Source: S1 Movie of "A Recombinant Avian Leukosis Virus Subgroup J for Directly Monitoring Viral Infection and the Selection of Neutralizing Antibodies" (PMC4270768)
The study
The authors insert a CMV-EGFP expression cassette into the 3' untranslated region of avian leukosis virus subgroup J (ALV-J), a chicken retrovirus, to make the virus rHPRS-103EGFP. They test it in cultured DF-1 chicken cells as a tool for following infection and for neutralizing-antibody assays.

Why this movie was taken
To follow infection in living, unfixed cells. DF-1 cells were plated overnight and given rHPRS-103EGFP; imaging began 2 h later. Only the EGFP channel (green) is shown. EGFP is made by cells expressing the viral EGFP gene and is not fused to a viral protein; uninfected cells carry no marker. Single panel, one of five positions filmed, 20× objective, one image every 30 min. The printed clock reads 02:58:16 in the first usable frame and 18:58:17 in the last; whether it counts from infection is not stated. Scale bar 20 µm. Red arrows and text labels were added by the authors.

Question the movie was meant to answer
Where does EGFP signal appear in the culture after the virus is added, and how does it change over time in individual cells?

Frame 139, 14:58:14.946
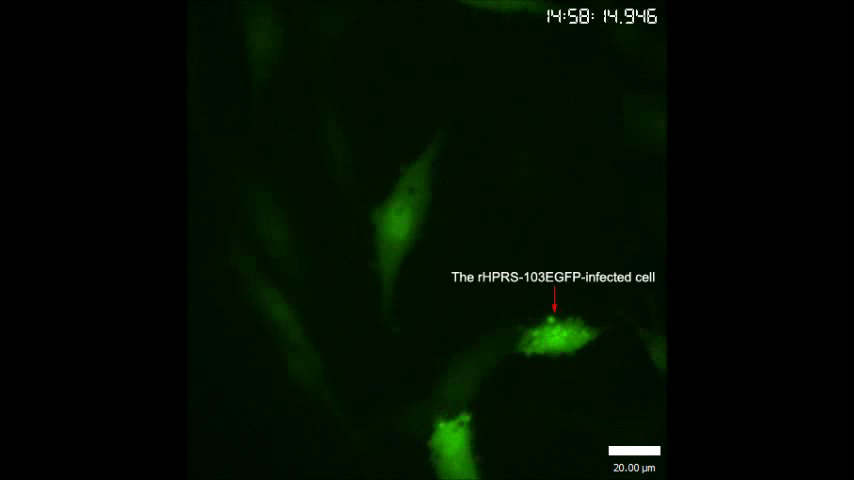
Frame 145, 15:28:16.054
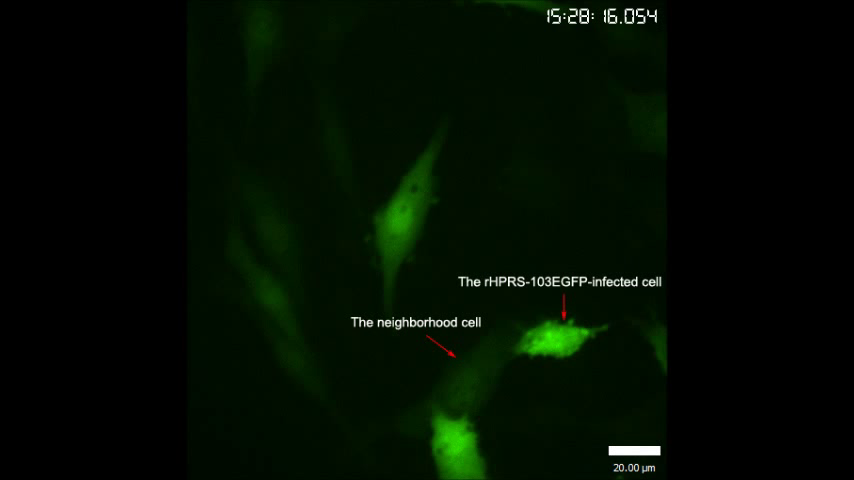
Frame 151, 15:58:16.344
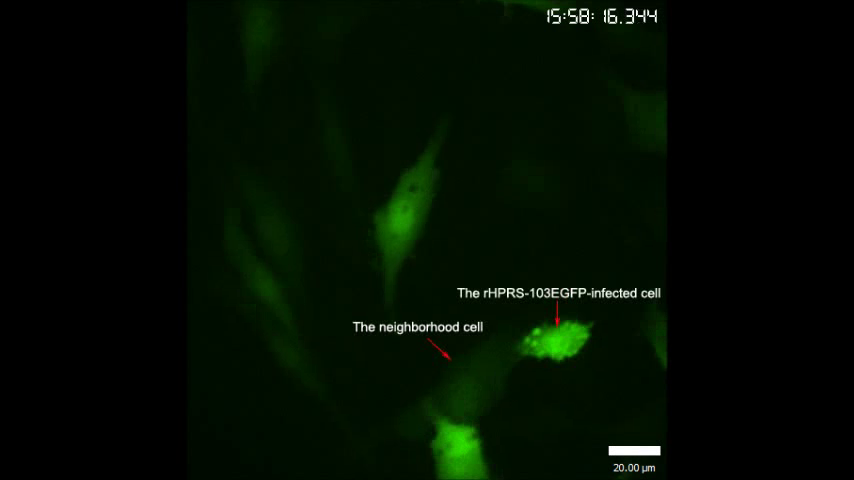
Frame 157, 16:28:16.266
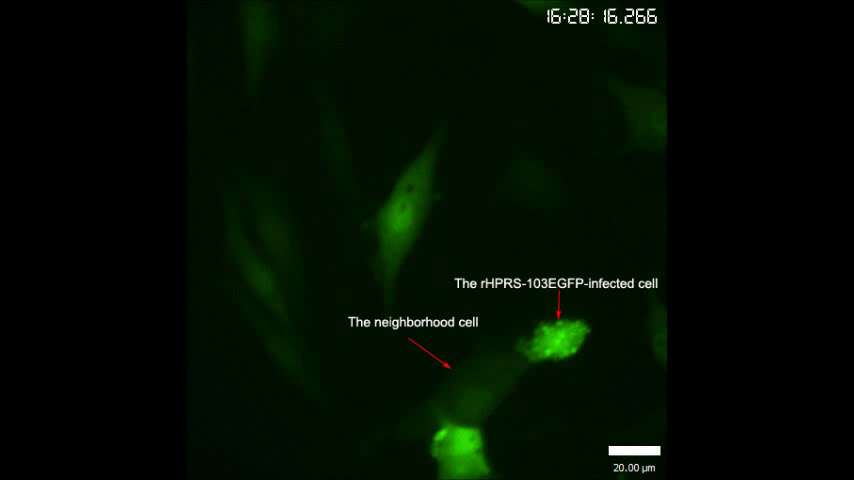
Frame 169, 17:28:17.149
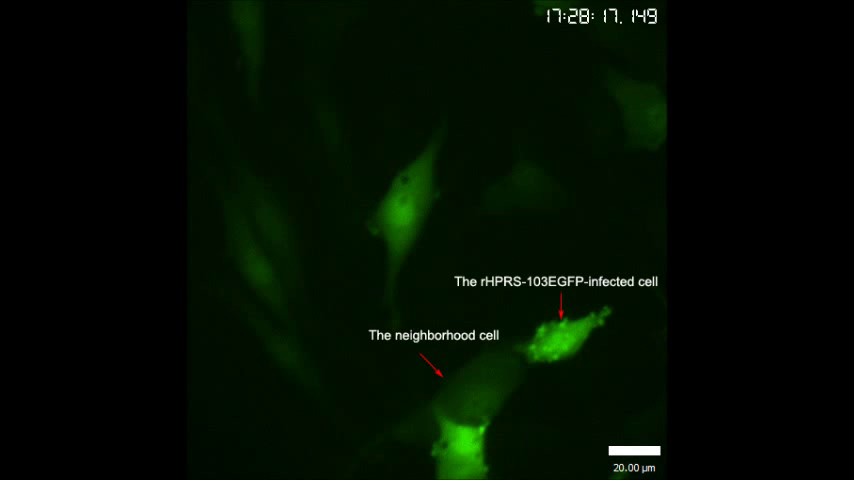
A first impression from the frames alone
A cell switches on EGFP in open space, with no visible positive cell touching it. Seen: this area is at or near background until about 14:28. A faint round patch appears by 15:28, and by 18:58 it is a crisp triangular cell with dark EGFP-excluding spots. My notes estimate about a sixfold rise in total signal from 15:58 to 18:58, against about 1.2-fold in the spindle cell, so focus or exposure alone is unlikely. Inference: this is the cleanest switch-on in the movie, and it is not the cell the authors labelled. It argues that a bright touching neighbour is not required; late expression from the original inoculum or infection by free virus would both fit. Thin or unlabelled contacts cannot be excluded.

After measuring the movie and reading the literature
A late-glowing cell apart from bright infected cells
One cell, about 18 micrometres from its nearest bright neighbour, became several times greener over about four hours, but faint green was in that space earlier and a thin process seems to run almost to that neighbour at the end, so the movie cannot show how or when it was infected.

A retrovirus-infected cell becomes green only after the virus has entered, copied itself into DNA and the EGFP gene has been expressed. The first reader noticed one cell that seems to go green by itself and asked whether this argues against a need for contact.

What the movie cannot test comes first: it has no brightfield, membrane dye, depth data or entry-blocking control, and its other four positions are unpublished. Route and time of infection are therefore untested, and the count is one cell.

The brightening is real. Within its final outline the cell rises from about 1 grey level above background at 13:58 to 22 at 18:58, while equal-shaped empty patches stay below 1. From 15:58 to 18:58 its total rises 5.6-fold against 1.25-fold for the spindle cell. The spindle's body stays 44-61 pixels, about 17-24 um, from it at all 32 time points. Part of the step at 15:28 is shared by other cells.

Two parts of the claim fail or weaken. The space was not clean: a faint patch lies near its upper left in several early frames, reaches the site at 08:28, forms a streak toward the right-edge cell at 09:28, then fades. It may be the same cell, another cell or a process. Nor is the cell clearly alone: at 18:28 and 18:58 a thin process seems to run almost to the spindle, though a stricter test was weak and at 18:58 did not exceed its controls. It could be the cell's own process, unseen until filled with EGFP.

Timing is the deeper problem. EGFP follows infection by hours, so absence of contact during brightening says little about contact at infection. Late onset is also ordinary: in chicken fibroblasts given an ALV-J GFP virus at MOI 10, about 40% are positive on day 1 and about 70% on day 2, and single-cell HIV onset after cell-free infection has a spread of about six hours.

The authors use this movie to suggest possible cell-to-cell transmission and ask for further work; they do not mention this cell. Its use is as a caution that the labelled neighbour alone does not single out contact. The stated dose, about ten infectious units per dish, also fits badly with several positive cells in the first frame.

I judge free-virus infection with ordinary delay most likely (60%), a faint cell settling or refocusing next (27%), contact infection 10%. Interest is low.

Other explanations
1) A dim, already positive cell moving, settling or coming into focus, wholly or partly (about 27%). For: earlier patch moving from (505,135) to (547,164), then fading; brightness steps shared by several cells; spindle edge sharpness rises slightly, 0.058-0.060 to about 0.07. Against: it never exceeded 3.6 grey levels before, later rise is smooth to over 20 with a stable outline. The normalised edge measure of the triangle itself is too noisy at low signal to decide.
2) Infection from a neighbour by contact, including a thin process or earlier touch (about 10%). For: the likely thin process; contact spread, including along filopodial bridges, is established for MLV. Against: the process is detected only hours after the rise began, and may be the cell's own process filling with EGFP. But it could have been present and dark, so its late appearance does not exclude earlier contact.
3) Exposure, display or codec artefact as the whole cause (<2%): empty patches stay flat. It distorts onset and fold change.
4) EGFP passing from the spindle through a bridge or fusion (<2%): the cell is brightest at its centre from the start and the process is dimmer than the cell.

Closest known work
Nearest: PMC4792377 (opened at passages): ALV-J-envelope RCAS GFP virus in chicken fibroblasts; GFP-positive fraction climbs over days even at MOI 10. Same: late recruitment of positive cells. Differs: flow cytometry, no positions or contacts. Left as new: only one imaged example with its distances, in the source paper's own movie.
PMC4270768 (source, opened): same virus and movie; suggests contact spread; does not describe this cell.
PMC5094736 (opened at passages): HIV single-cell onset; cell-free 34.5 +/- 6.1 h, coculture 28 +/- 5.0 h. Differs: HIV, two-hour infection window.
PMC2709449 (opened at passages): MLV spreads at contacts and along filopodial bridges. Differs: particle imaging with a methyl-cellulose control.
PMC11349186 (opened at passages): ALV-J GFP virus, slow rise over two weeks in receptor-edited cells; not single-cell tracking.

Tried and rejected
Artefact as sole cause: rejected by flat control patches. Clean dark site before 14:28: rejected by background-fitted residuals. Complete isolation at the end: not supported, although the stricter process test was weak. Focus as sole cause: unlikely but not excluded. Automatic whole-field segmentation merged touching cells, so it gave no clean count of switch-ons. An exact onset time was not claimed, because of compression and unknown display scaling. Searches found no published live-imaging study of ALV-J contact spread.

